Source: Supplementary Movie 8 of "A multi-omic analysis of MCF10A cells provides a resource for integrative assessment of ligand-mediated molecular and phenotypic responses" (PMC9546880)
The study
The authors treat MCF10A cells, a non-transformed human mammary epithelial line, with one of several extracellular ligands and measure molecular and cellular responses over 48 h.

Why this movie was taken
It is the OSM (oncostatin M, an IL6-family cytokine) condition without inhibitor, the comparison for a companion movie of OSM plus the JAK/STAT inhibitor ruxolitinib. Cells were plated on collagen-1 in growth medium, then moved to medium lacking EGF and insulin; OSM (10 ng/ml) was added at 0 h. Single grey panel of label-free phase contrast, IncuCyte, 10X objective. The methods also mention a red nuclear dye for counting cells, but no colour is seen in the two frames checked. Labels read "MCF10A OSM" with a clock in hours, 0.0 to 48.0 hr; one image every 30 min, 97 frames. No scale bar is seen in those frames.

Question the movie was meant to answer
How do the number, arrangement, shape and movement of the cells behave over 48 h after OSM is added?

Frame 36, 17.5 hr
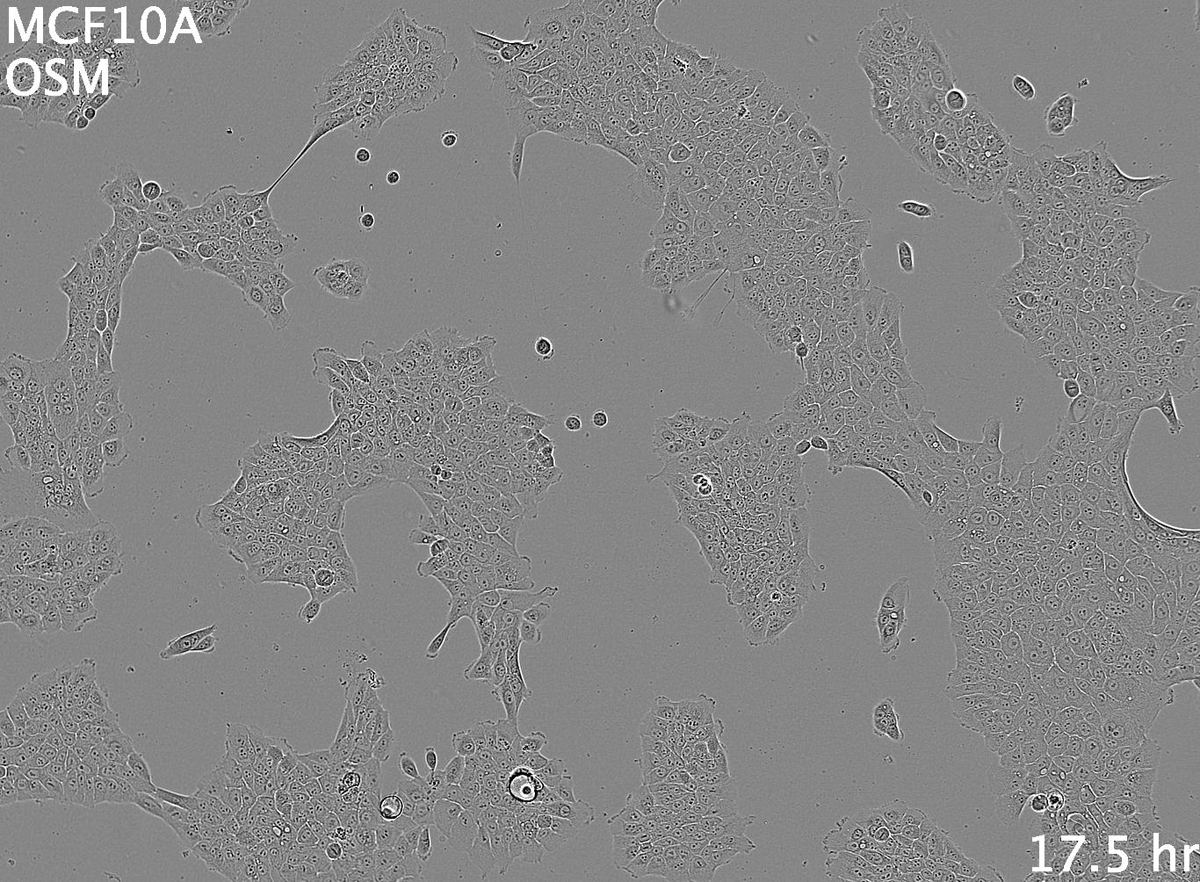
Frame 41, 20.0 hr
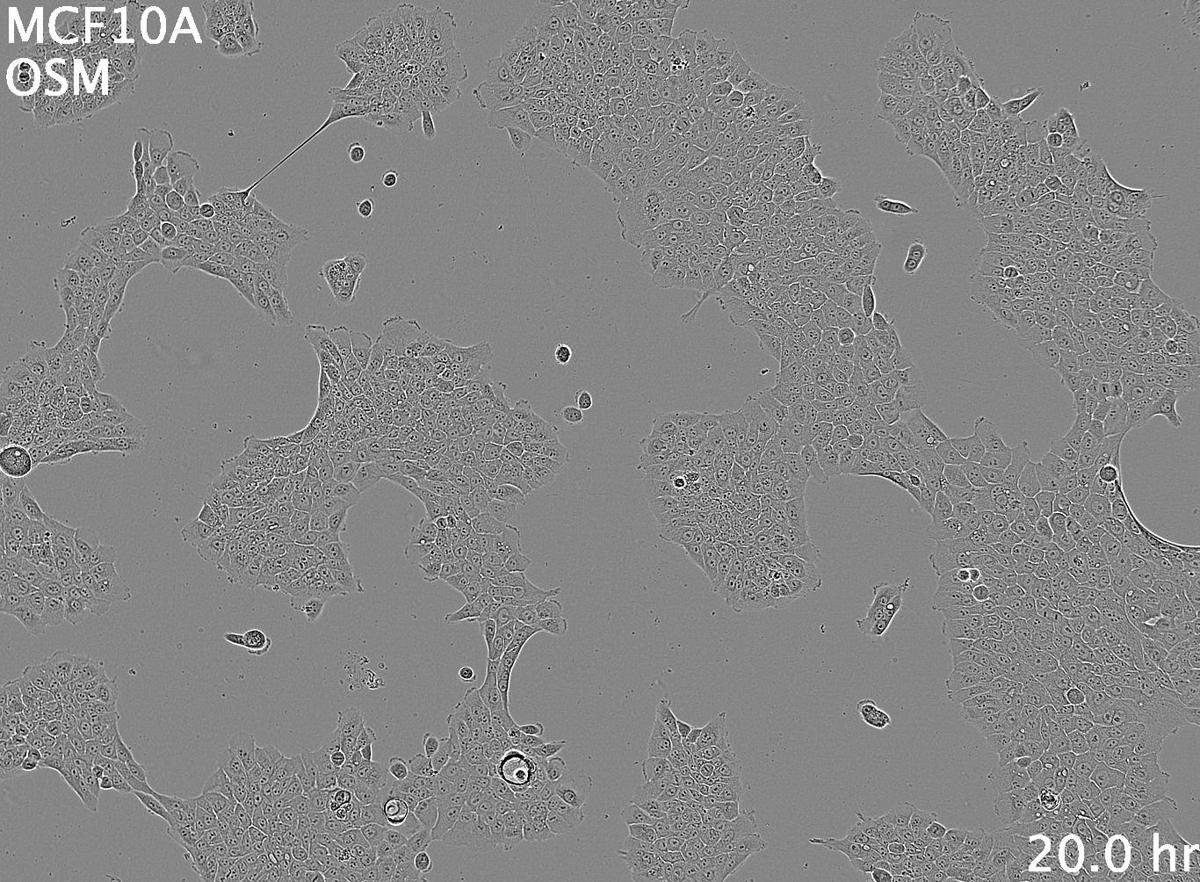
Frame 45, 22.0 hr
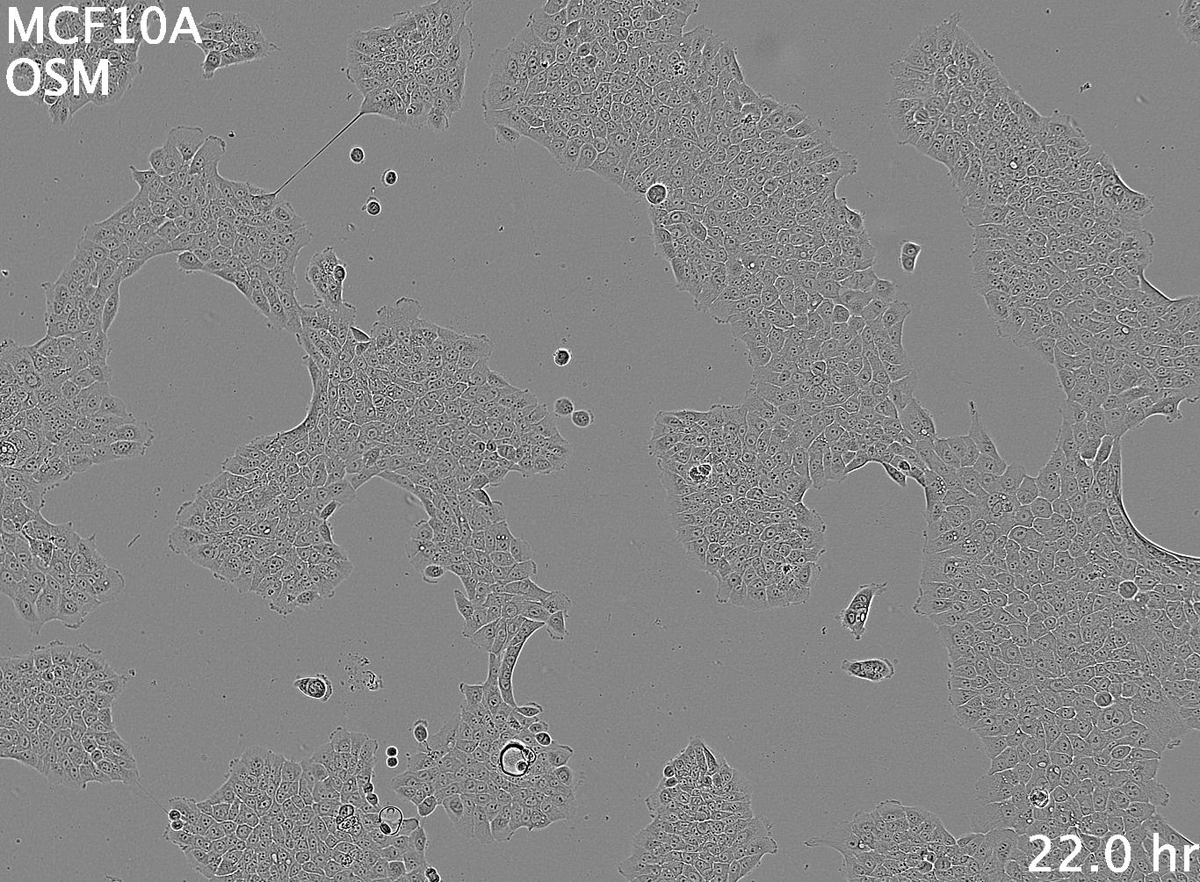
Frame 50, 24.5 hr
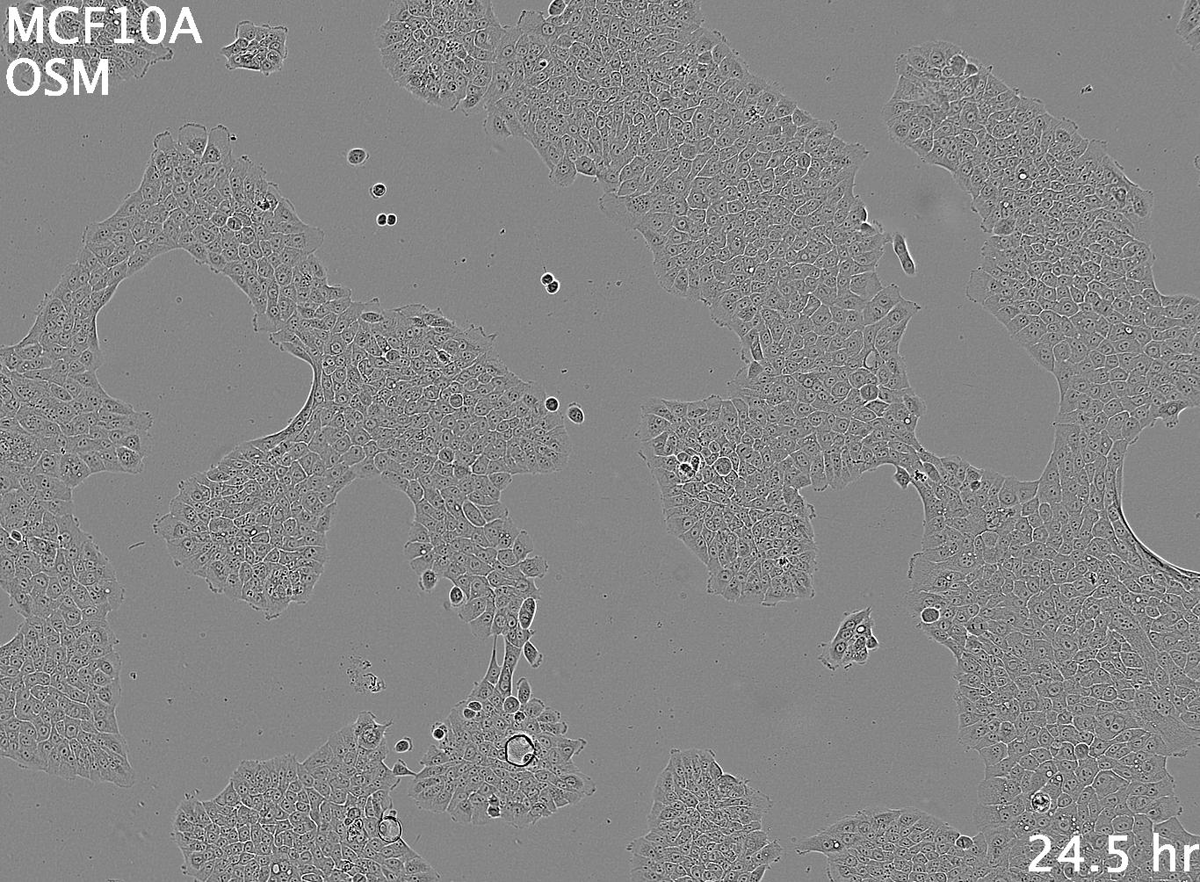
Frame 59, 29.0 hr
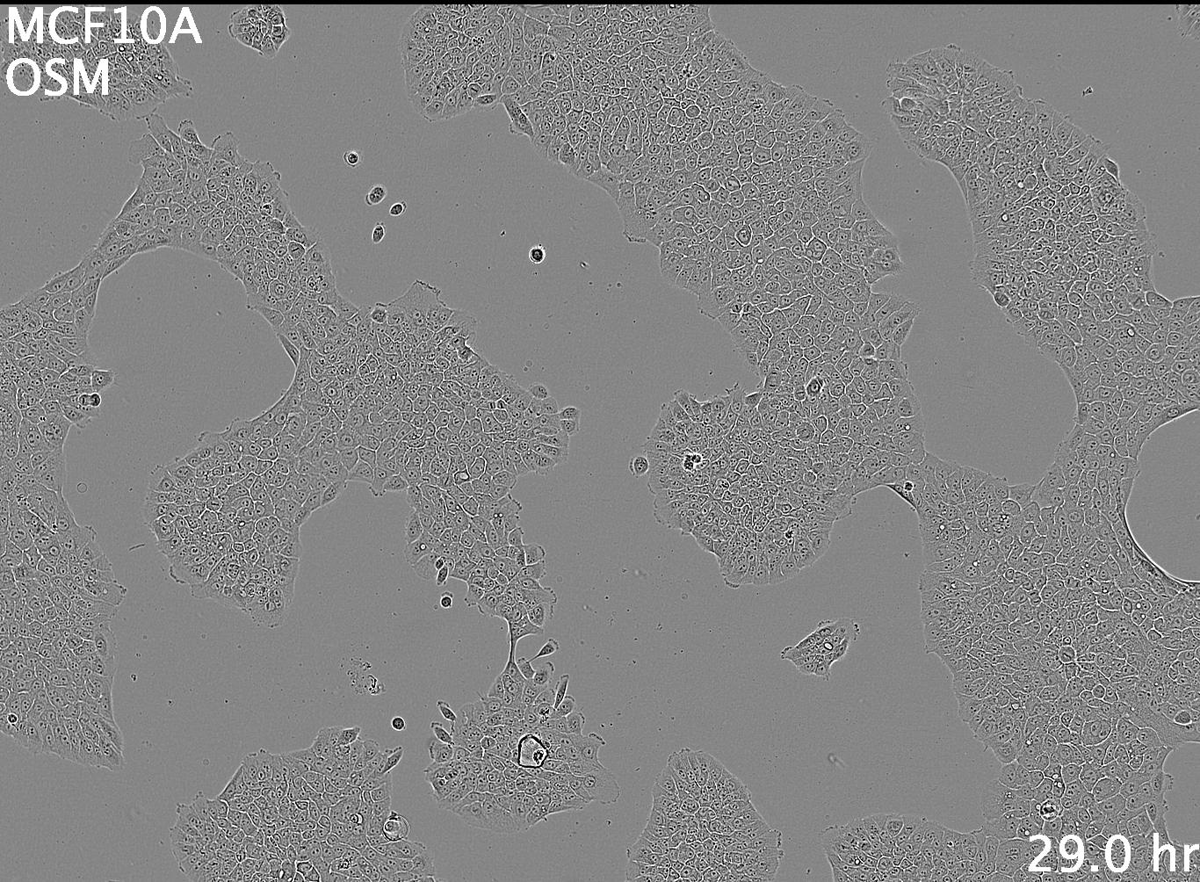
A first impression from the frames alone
Late isolated cells stay round and nearly stationary for many hours, yet some divide. Seen: in the first 10 h many single cells are spindle-shaped or spread, and round ones often dock and flatten quickly. From about 17 h small groups of round cells stay in nearly the same places on bare collagen, in the upper gap until 48 h. Some become pairs (24 h, 40 h and 46 h), and several daughters stay unspread near a sheet without joining it. Inference: being single seems to change from a transient to a stable state. Spreading may have become dependent on neighbours, integrin engagement may have fallen, or the least adhesive cells may simply be left over after the others dock. Division argues against all of them dying.

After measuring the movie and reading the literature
Late single cells round up beside OSM sheets
In one field of breast epithelial cells given oncostatin M, the few cells lying alone on bare collagen in the second day are mostly small, round and slow while the sheets beside them stay spread, yet some of these round cells still divide; the cause was not tested.

What could not be tested comes first: there is no PBS or second OSM field here, no viability dye, no adhesion imaging, and docking time by hour could not be measured because tracks break at contacts and divisions.

The observation itself holds. In this one OSM field, isolated objects go from 0.30 (0-10 h) and 0.16 (10-18 h) small and round to about 0.6 after 28 h, spindles nearly vanish, and the median 30-minute step falls to 1.2 px, about a twentieth of a cell diameter (same trend). Only 6-9 objects per late frame are scored and the same cells recur. Upper-gap cells move 1-29 px net over 12-31 h. Some are plainly alive: 6 divisions were seen between 25 and 40 h, and in 5 of 6 the daughters separated; in one they flattened as a joined pair.

The reader's early contrast is too sharp. Nearly a third of isolates were already small and round at 0-10 h, and an early cell stayed within 9 px for 24 h.

Nor are the late cells simply leftovers. In the upper gap, 3 of 3 cells elongated at 16 h had rounded by 18-20 h. Beside the bridge, 2 edge cells clearly, and a third probably, stretched, let go and rounded, though they may have docked there earlier. Near sheets the pool turns over, which is what the reader said would refute a stable state; the upper gap is the exception.

Slowing and rounding part ways. Sheet edges slow about twofold too, and ruxolitinib isolates slow more than OSM ones, so slowing is general. Rounding is less so: late small-and-round fractions are 0.07-0.27 in the 5 other conditions against 0.59 in OSM. Against a clean OSM effect, TGFB+EGF also rises (0.11 to 0.27), EGF has few late isolates, and density differs between movies. Dependence on neighbours, integrins or JAK/STAT is therefore inference.

The paper reports OSM clustering, collective migration and the ruxolitinib block; loose cells are visible in Fig. 7a and 7g but no passage found describes them. The nearest paper opened, PMC13720081, uses population averages. Rounding on loss of adhesion is known in general (abstract). I score it as a new case of a known kind, modest in interest, worth a replicate count with PBS and a viability dye.

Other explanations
1. Leftover least-adhesive cells as sole cause (about 0.2). For: isolates fall from 24 to 6 per frame by 28-38 h; round cells existed at 0 h. Against: 2 clear edge releases, 6 divisions, and 3 of 3 elongated upper-gap cells that later rounded.
2. Global slowing with medium age or density. Explains the slowing (about 0.7): sheet-edge change falls 3.95 to 2.09, and ruxolitinib isolates slow more, 1.52 to 0.22 px. Explains the rounding (about 0.2): against it, slow ruxolitinib and HGF isolates stay elongated (0.47, 0.52 spindle).
3. Dying cells for most (about 0.1). Against: 6 divisions and ruffling rims. For: one upper-gap cell looks condensed and blebbing at frames 61-70. No viability dye.
4. Changed substrate where sheets had been (about 0.1). Not tested.
5. Segmentation artefact (below 0.05): crops show the same cells, though merged doublets affect area and steps.

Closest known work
Nearest opened: PMC13720081 (keyword passages) and its preprint PMC12485869, same group, cells and ligand. Same: OSM raises clustering, coordinated movement, P-cadherin and Snail; mean squared displacement of single cells unchanged against EGF. Differs: population averages; no passage found on isolated round cells, edge release or off-sheet daughters. Left as new: only the descriptive behaviour of those few cells in one field.
Not opened, abstracts only: PMC10165398, partial loss of adhesion makes interphase cells round; PMC7614879, Ras changes respreading after mitosis; PMC4131020, E-cadherin loss alters MCF10A adhesion.
Lead from memory, not checked: OSM described as promoting detachment of T-47D breast carcinoma cells; if so the effect is of a known kind.

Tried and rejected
Track length as docking or survival time: rejected, tracks break at division and contact. Five-hour persistence was noisy and went both ways (11 of 38 at 0 h, 4 of 4 at 28 h, 6 of 10 at 40 h), so a fall in docking rate is not established. First threshold caught debris and was replaced. Distance to the nearest sheet: script gave no output, not rerun. Cross-movie scale rests on 6-31 round objects per movie and density differs widely (cover 0.06-0.62), so only large shape differences are used. My first draft spoke of edge shedding generally; narrowed to 2 clear and 1 probable cells.

